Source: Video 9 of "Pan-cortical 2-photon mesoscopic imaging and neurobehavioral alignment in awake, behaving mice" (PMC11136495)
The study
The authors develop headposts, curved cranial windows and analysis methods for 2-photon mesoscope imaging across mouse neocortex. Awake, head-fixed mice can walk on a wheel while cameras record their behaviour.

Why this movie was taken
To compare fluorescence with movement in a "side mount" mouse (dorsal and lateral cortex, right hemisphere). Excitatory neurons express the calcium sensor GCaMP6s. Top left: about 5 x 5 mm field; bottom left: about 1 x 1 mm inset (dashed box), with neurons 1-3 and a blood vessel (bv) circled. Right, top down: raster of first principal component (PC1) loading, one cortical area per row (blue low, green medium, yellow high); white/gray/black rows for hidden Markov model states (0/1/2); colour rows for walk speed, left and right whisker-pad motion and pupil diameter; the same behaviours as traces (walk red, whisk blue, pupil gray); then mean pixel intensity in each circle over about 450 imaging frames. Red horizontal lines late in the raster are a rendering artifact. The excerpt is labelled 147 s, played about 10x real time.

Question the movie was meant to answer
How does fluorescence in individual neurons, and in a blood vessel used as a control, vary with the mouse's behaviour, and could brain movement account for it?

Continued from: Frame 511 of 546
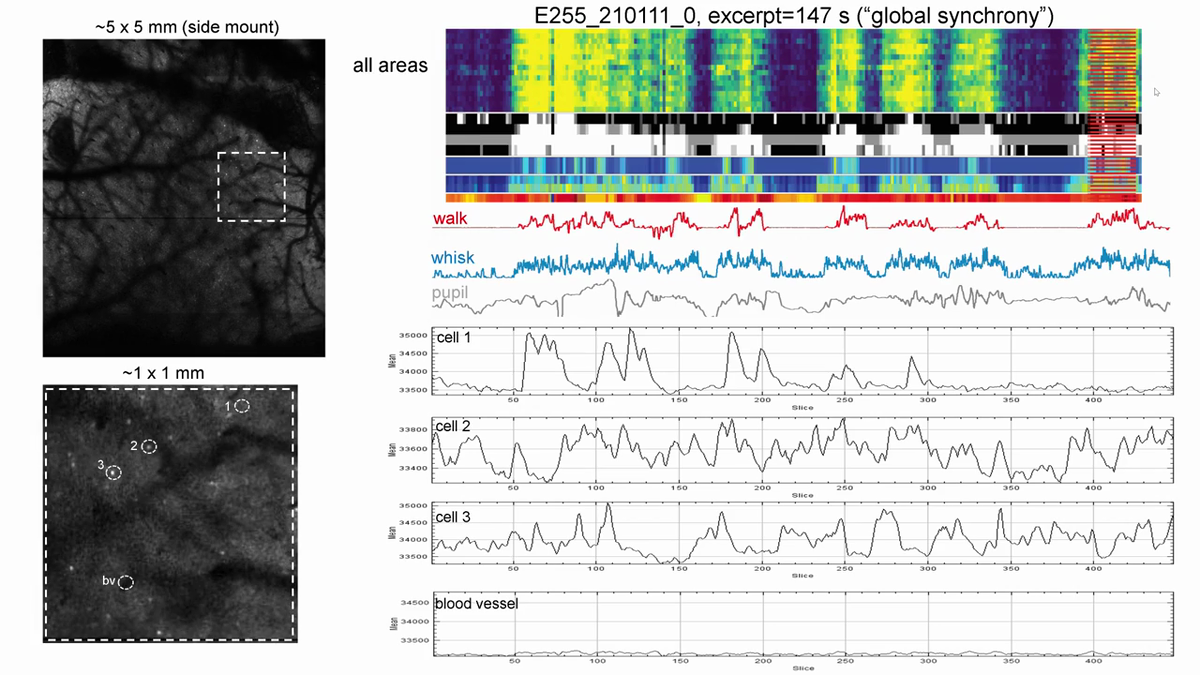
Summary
Excitatory neurons across the cortex share a signal that follows behavioural state, while individual cells keep their own firing patterns, reported by GCaMP6s as calcium enters during spiking. The mouse is still for about 16 s (quiet state). Whisking then becomes sustained, PC1 loading rises in nearly every area, walking follows, and raw tissue glow rises by about a fifth. Loading falls across the cortex at about 53–57, 67–78, 87–90, 101–103 and 114–129 s, as whisking fades, and recovers when it resumes. Neuromodulatory, thalamic and motor-related inputs probably drive this together, but none was measured.

Neuron 1 bursts strongly during movement at about 19–24, 35–40 and 60 s, less strongly at 65 s, gives transients of about 40% and 55% near 82 and 95 s, then stays near baseline, including the final walk (about 130–140 s). Neuron 2 fluctuates, tending to be higher in the active state but dropping in some walks. Neuron 3 has peaks near several transitions, including 113 s, but also fires at other times. The vessel varies by only about 100 units.

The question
The movie answers this partly. Fluorescence varies with behaviour differently in each neuron: neuron 1 rises only in some movement bouts, neuron 2 loosely follows the active state, and neuron 3 is often active near transitions. Brain movement is a poor explanation for the large signals. At movement onset neuron 1 rises about 1,600 units while the vessel rises by about 100 or less (frame 129), later transients differ in timing (frames 257, 385, 511), and the tissue shifts sideways by less than about 1 µm throughout. Each neuron, even the small-range neuron 2 (about 600 units), changes largely independently of the tissue ring around it. In a companion recording, an activity-independent label showed no change at a marked movement comparable to the calcium label's transients.

The vessel is an imperfect control. It follows the glow of the tissue around it, which probably leaks in. Near 25 and 45–48 s the whole image loses a nearly constant amount of brightness, including the vessel, and brief drops in PC1 loading coincide; stray light or detector offset is likelier than neurons. Axial movement was not measured, and can mimic activity in small structures (PMC7318612). Three chosen neurons cannot represent the population: among about 115 variable spots in the patch, roughly half rise with PC1 and one in seven falls.

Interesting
1. Neuron 1's recruitment fades, unevenly, over repeated bouts, until the last walk, about as vigorous as earlier ones, evokes nothing. Tissue texture around it barely changes and other cells still respond, so focal drift or general silence is unlikely; adaptation or changed context remains possible. The decline is clear, its cause uncertain. Test it with longer recordings, z-stack registration and a calcium-independent red label.

2. Cortex-wide loading follows whisking (correlation about 0.8) more closely than walking or pupil (both below 0.5). It rises about half a second after whisking, typically about a second before walking, and falls near 87 s while the pupil stays dilated. Cholinergic and noradrenergic axons behave similarly in other work, rising with whisking and before walking (PMC10238096), and so could supply it. I am moderately sure, as the excerpt was chosen for synchrony. Test it by lagged regression across sessions, acetylcholine and noradrenaline sensors, and silencing of their inputs.

3. Neuron 3 peaks around several state changes, including a sharp transient as walking ends near 113 s, so it might signal transitions. Confidence is low, because it also fires during quiet and mid-movement. Test it by aligning many onsets and offsets against time-shuffled data.

